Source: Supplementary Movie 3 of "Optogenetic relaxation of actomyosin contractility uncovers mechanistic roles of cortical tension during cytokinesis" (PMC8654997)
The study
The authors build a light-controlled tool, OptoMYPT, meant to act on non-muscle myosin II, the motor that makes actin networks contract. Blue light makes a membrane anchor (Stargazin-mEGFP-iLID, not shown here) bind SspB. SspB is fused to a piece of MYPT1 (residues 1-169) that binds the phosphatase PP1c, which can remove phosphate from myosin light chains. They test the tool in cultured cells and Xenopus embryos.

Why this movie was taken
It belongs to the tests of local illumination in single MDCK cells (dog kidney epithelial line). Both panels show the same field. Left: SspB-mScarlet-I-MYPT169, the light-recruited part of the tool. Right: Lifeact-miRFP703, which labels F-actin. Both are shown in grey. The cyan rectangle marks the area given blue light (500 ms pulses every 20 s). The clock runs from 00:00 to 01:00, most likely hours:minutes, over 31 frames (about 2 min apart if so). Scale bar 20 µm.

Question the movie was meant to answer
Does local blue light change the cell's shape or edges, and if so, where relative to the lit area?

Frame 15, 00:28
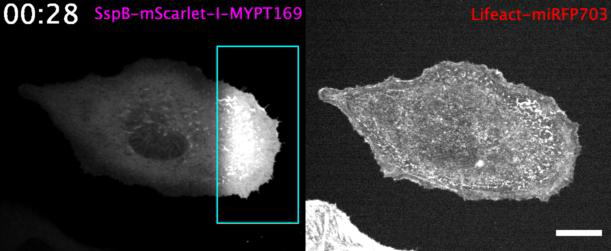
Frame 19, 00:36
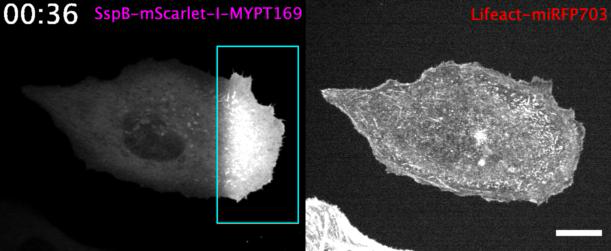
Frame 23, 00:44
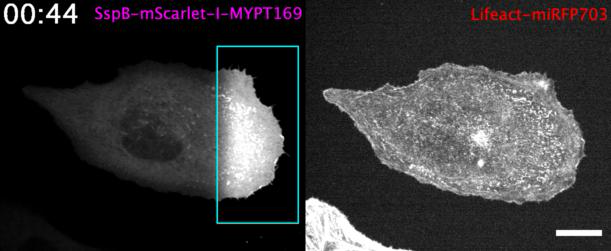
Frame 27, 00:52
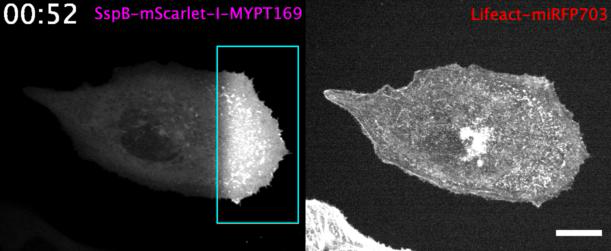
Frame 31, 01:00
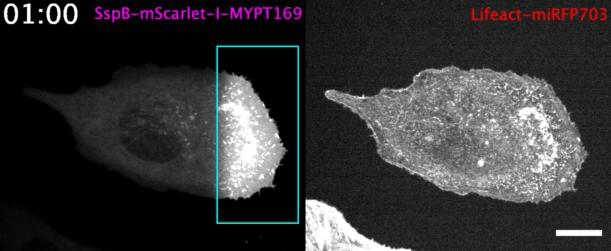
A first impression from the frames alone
The unlit end, which did not recruit the tool, retracts from its sides tens of minutes after the lit end spreads. Frames: the lit end gains most of its area by about frame 19. From about frame 14 both flanks of the far unlit end draw in, fastest in frames 27-31, leaving a thin process whose tip slips back only slightly. Known: retained myosin II tension can pull concave edges between fixed adhesions, and protrusion can raise membrane tension elsewhere. Inference: yielding at one end may let contraction win at the other, or may actively raise Rho/myosin activity there. The delay suggests a slow coupling such as tension build-up, adhesion turnover or polarity. Spontaneous polarization of an already active cell remains possible.

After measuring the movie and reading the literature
Cell's unlit end narrows after lit end spreads
In one kidney cell whose one end was made to relax with blue light, that end spread and the far, unlit end later narrowed to a thin tail; the authors already report this retraction, and the movies cannot show that the light caused it.

What cannot be shown comes first: whether light caused the far-end retraction. This movie has one dark frame, and of two other locally lit OptoMYPT cells none repeats it cleanly.

The retraction itself is real in this one cell. The lit end grows from 646 to 1407 µm² by frame 19 and peaks at 1522 in frame 25. The unlit end peaks at 887 µm² in frame 14 and falls to 569 by frame 31; both flanks lose area and neither gains. Loss quickens at the end, 8.3 to 12.7 µm²/min. The tip slips back only about 3 µm, leaving a narrow tail. There is no drift, and every threshold keeps the fall.

The delay is weaker than it looks. While the lit end spreads, the far end grows, including a lower lobe of about 141 µm² whose withdrawal is part of the later loss. Meanwhile another unlit region, the upper shoulder, loses 194 µm² in frames 5-14. So the half-hour lag belongs to one chosen region.

In Movie 2, the OptoMYPT cell's far end does not shrink (810 to 873 µm²) though its lit end gains 666, part of it before light. In Movie 6, an unlit side process narrows around a fixed tip, then withdraws about 29 µm from frame 19. The withdrawal follows light by some 24 minutes, which would fit the reader, but narrowing runs steadily from the first dark frames. The Movie 2 MYPT-free cell grew in the unlit region measured. Too few cells to establish or exclude a light effect.

The best reading is ordinary front-rear polarization: one end spreads, the other becomes the rear, and its edges draw in around an anchored tip. Light may have biased it (0.5); spontaneous polarization is a strong rival (0.4). Myosin tension, membrane tension and adhesion release are all untested.

The paper already reports the event: the movie title, Fig 2h with this cell, and the text, where it is 'often' seen and linked to membrane tension. No count, control or timing was found; Supplementary Fig 5 plots none. One correction: the arrowheads mark the tip, yet the tip lies farther out at 01:00 than at 00:20; the flanks retract.

Delayed rear retraction after front protrusion is known in Dictyostelium (PMC5863766), and Rho activation opposite a protrusion in HL-60 cells (PMC13279283). Left as new: kinetics and geometry from one cell. The useful next step is measuring opposite-end area in the authors' own light, dark and SspB-only cells of Fig 2g.

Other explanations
(a) Spontaneous polarization or tail formation regardless of light (0.4). For: one dark frame, a ruffling, asymmetric cell at frame 1; in Movie 6 two unlit processes shrink in the dark frames 1-6 (side process mean width 10.4 to 8.5 µm and area 389 to 313 µm² at a threshold scaled to its own brightness; right process 446 to 343 µm², fixed threshold, so dimming contributes) with no speeding up at light onset. Against: in Movie 6 the tip itself slides only from frame 19, after light; here the spread is into the lit box and authors' dark cells protrude less (Fig 2g). (b) Membrane-tension signalling from the protrusion to Rho at the far end (0.25, overlaps the main reading). For: the authors' suggestion, PMC13279283. Against: that link is described as rapid, whereas this far end grows until about frame 14; no sensor. (c) Simple area trade, lit gain feeding on the rear (0.15). Against: total area rises 4845 to 5521 µm² and falls, to 5180, mainly after lit growth stops. (d) Background leak: basal MYPT169 activity favours tails everywhere (0.15). For: phospho-MLC is lower before light and MYPT296 gives elongated protrusions in the dark. Not tested here. (e) Drift or threshold artefact (<0.03): excluded; focus not measured.

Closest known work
PMC8654997 (source, opened): nearest; same cell, same claim. Left as new: only timing and flank geometry in one cell. PMC5863766 (opened in passages): Dictyostelium polarizing toward cAMP protrude the front first and retract the rear about 14 s later, independent of myosin motor contractility; same order, different cell and cue, far shorter delay. PMC13279283 (opened in passages): local Rac-driven protrusion raises membrane tension and rapidly activates Rho at the opposite side through mTORC2 in HL-60 cells, components tested in resuspended MDCK; different trigger, no slow side narrowing described in the passages read. PMC5309899 (opened in passages): optogenetic relaxation in MDCK; tractions in unexposed adjacent cells constant, focal adhesions reduced; the passages read do not treat the far end of a single cell. PMC6863396 (abstract only): rear retraction through low rear membrane tension, caveolae and RhoA.

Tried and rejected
Drift, repeated frames, threshold choice: rejected as explanations. Area trade between ends: total area is not constant. Movie 2 far end: no repeat. Movie 2 mid-zone loss (2607 to 2239 µm²): rejected as a repeat, most of it (to 2414) falls in frames 1-6, before the light box. Movie 6: my first fixed-threshold measure mixed dimming with narrowing; repeated with a threshold scaled to the process's brightness, which keeps the pre-light narrowing and shows the tip withdrawal only from frame 19, so it is counted as partial, not as a plain negative. The fixed threshold on the right-hand process stays confounded by dimming. Movies 4 and 5 judged by eye. The SspB-only outline in Movie 2 touches a neighbour and a label, so only its lower-right region is used. Searches returned no separate report of OptoMYPT opposite-end retraction.

